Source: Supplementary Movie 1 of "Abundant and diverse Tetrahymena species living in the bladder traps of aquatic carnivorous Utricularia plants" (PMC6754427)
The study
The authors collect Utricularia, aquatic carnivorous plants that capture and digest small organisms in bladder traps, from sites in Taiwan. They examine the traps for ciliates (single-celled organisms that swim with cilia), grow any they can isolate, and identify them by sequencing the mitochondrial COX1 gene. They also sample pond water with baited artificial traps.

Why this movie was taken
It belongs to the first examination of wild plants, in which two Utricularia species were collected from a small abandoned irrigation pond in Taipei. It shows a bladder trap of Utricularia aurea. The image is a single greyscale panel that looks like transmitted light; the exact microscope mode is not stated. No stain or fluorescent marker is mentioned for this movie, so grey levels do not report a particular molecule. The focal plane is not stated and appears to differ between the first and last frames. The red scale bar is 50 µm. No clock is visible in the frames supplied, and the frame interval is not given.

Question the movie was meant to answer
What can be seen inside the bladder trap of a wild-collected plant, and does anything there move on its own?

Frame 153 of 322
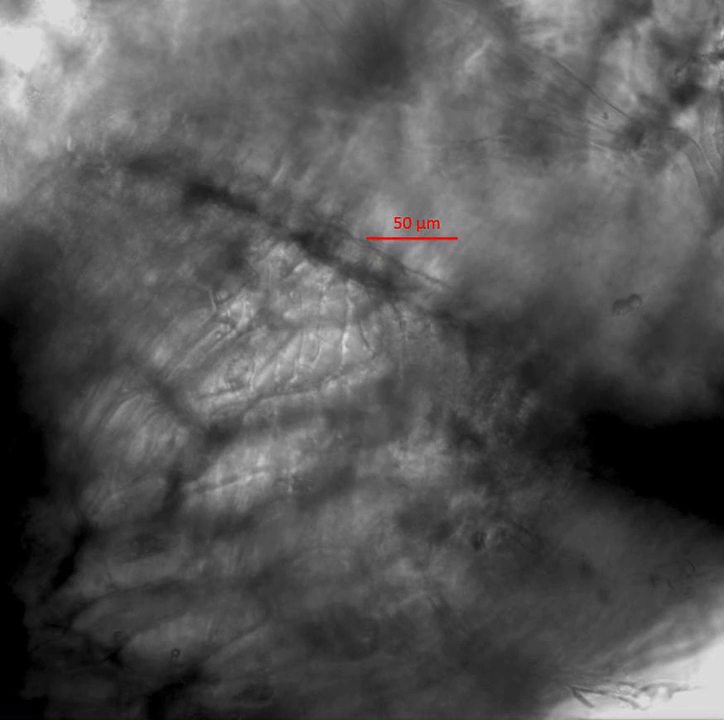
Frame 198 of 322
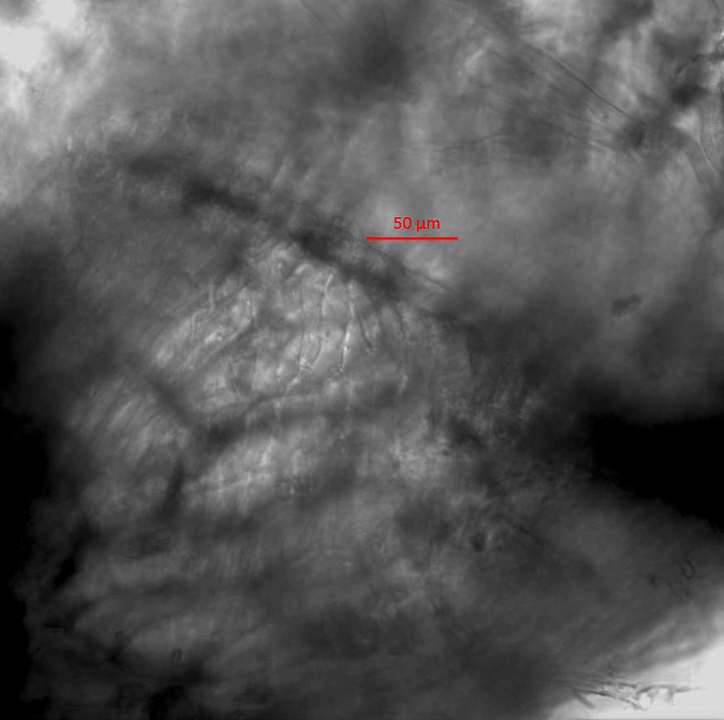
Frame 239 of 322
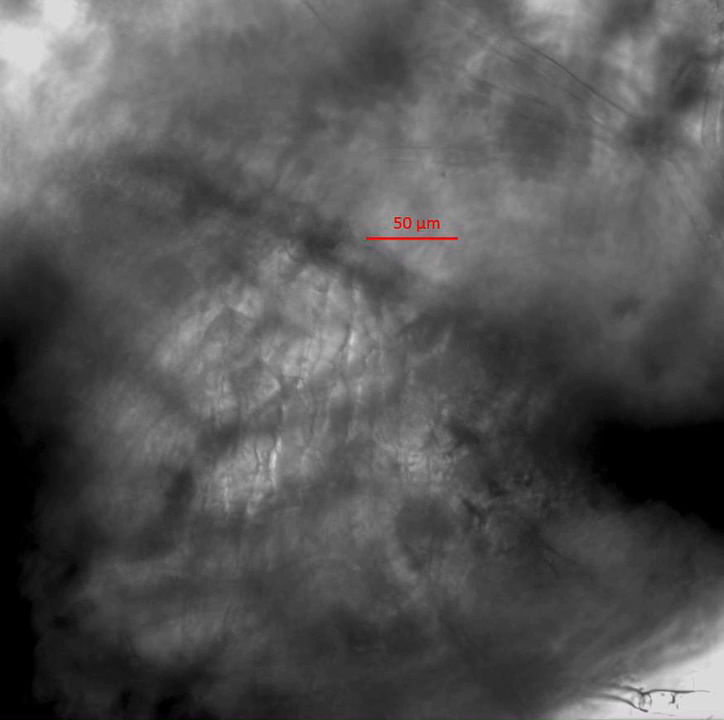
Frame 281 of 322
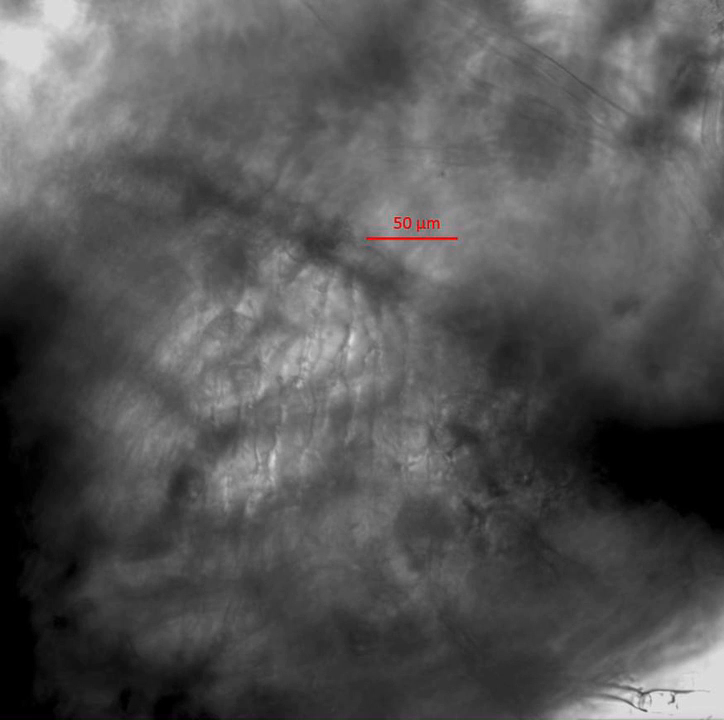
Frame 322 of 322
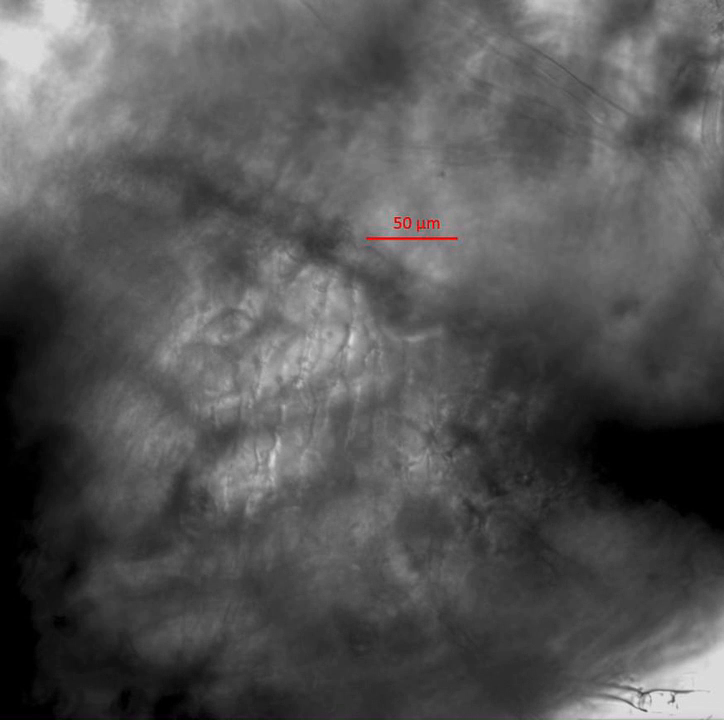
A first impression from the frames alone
Several bodies move and change outline behind a stationary gland-like lining. Seen: patches and bodies about 20-30 µm across shift, round up, fade and reappear at different sites and times, while cell walls and finger-like outlines stay fixed and sharp. Examples are the shadow crossing the bright cell (about 112-131), the bright-rimmed margin sliding (about 159-191) and the dark body shifting toward the opaque mass (about 256-275). Knowledge: Brownian motion is far too weak at this size, and ciliates are known from traps of other Utricularia. Inference: a living community of protists occupies the trap without being rapidly digested. No cilia, full path or feeding is visible.

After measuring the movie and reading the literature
Ciliate-sized bodies move inside a bladderwort trap
Inside the trap of one carnivorous water plant, several cell-sized bodies shift and turn, and one is followed out and back, while the trap wall stays still; the authors themselves present this movie as ciliates swimming in the trap.

What cannot be tested comes first. There is no fixed or cell-free trap, no clock, and no resolved cilia, so identity and speed stay open.

The trap wall in this movie is still, and things behind it are not. Before about frame 118 the operator mostly focuses down through the wall. Two stretches then have nearly constant focus, 117-214 and 240-322. Many images are repeated, leaving about 63 distinct states in 322 frames. Within the two stretches the picture shifts by at most 0.05 pixel per step, while strong change is limited to the bright tissue and its right edge.

Subtracting the static background turns vague shadows into compact oval bodies. In the second stretch 14 of 15 distinct images show four or more changed sites in the tissue, and none appears in control areas; one image, 280, shows only two. The first stretch gives 16 of 17 but also four control sites, so refocusing contributes there. Sites can be fragments or ghosts, so I claim at least three bodies by eye. One was tracked: usually 21-30 by 14-22 µm, it goes toward the opaque mass, blurs, and returns, a path of about 160 µm for a net 14 µm. The first reader described only its outward leg.

Is the motion independent? Directions are opposed in 7 of 13, 4 of 10 and 4 of 11 usable steps for three pairs of windows, with mean cosines near zero. Against this, the two left windows share horizontal steps (r = 0.72), though not vertical ones (r = -0.48). One flow carrying everything is unlikely; local eddies are not excluded for every site.

The best explanation, about 88%, is ciliates, probably Tetrahymena, swimming in the trap fluid. Size and the reversal fit, and the authors sequenced Tetrahymena from plants of this pond. That the filmed bodies are these cells is inferred. Survival without rapid digestion, and a many-species community, are untested here.

Movie 4 shows ciliates in culture, Movie 2 a weak hotspot in a trap, and Movie 3 is confounded by drift.

The paper already states the result and cites this movie for it; none of its five main figures, all opened, plots movement in a trap. Living ciliates in bladderwort traps are long known (PMC8707321) and have been counted in U. reflexa (PMC6297986). That cells linger beside the lining rests on one track in one trap. The finding is real, ordinary and already reported.

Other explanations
1. Focus change or stage vibration: explains frames 1-117, the jumps at 215-239 and part of 117-141, where control sites also appear (2 at frame 117). Against it in 240-322: shift at most 0.05 px, change at discrete sites, 0 control sites. 2%.
2. Compression or repeated frames: padding is real but would freeze motion, not carry a body 90 px and back. 1%.
3. Passive bodies carried by flow: for it, upper-left and lower-left windows share horizontal steps (r = 0.72). Against it, their vertical steps do not agree (r = -0.48), the upper-right window has r_x = -0.29 and -0.46 with the others, and the body reverses. Local eddies made by other swimmers are not excluded for every site. 4%.
4. Wall, gland or organelle movement: walls and finger-like outlines stay put and bodies pass behind them. 1%.
5. Other living things (euglenids, flagellates, part of a small animal): self-movement remains but the name changes; no diagnostic structure is visible. 4% for all bodies, about 10% for some of them.

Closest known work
Nearest: PMC6754427 (source, opened): same movie, same claim, with COX1 identification of cultured cells. Left as new: only the numbers here (one out-and-back track, site counts).
PMC6297986 (opened): tens to hundreds of ciliates per trap in U. reflexa, up to about 50,000 per ml, with bacterivory measured, and bacterivorous protozoa in high numbers in traps of all aquatic Utricularia those authors studied. Differs in species, and uses counts rather than a filmed track.
PMC8707321 (opened): Darwin's living 'Infusoria', Hegner's view that ciliates are captives and some may be digested, and the current commensal view.
PMC12516953 (opened): T. utriculariae from U. reflexa traps and low oxygen; no filming in a trap in the passages I read.

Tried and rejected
Thresholding consecutive differences gave many false sites, including in static areas. Site counts are inflated by split bodies and background ghosts, so my earlier 'at least four bodies' is narrowed to four or more sites and at least three bodies by eye. The first-stretch count is not relied on: 4 control sites appeared. My earlier flat statement that there is 'no shared flow' is withdrawn: one window pair shares horizontal steps (r = 0.72). A quiet-before-118 test compared repeated copies of single images and shows nothing about absence of motion. No speed was calculated. Movies 2-3 are limited by residual edge motion.

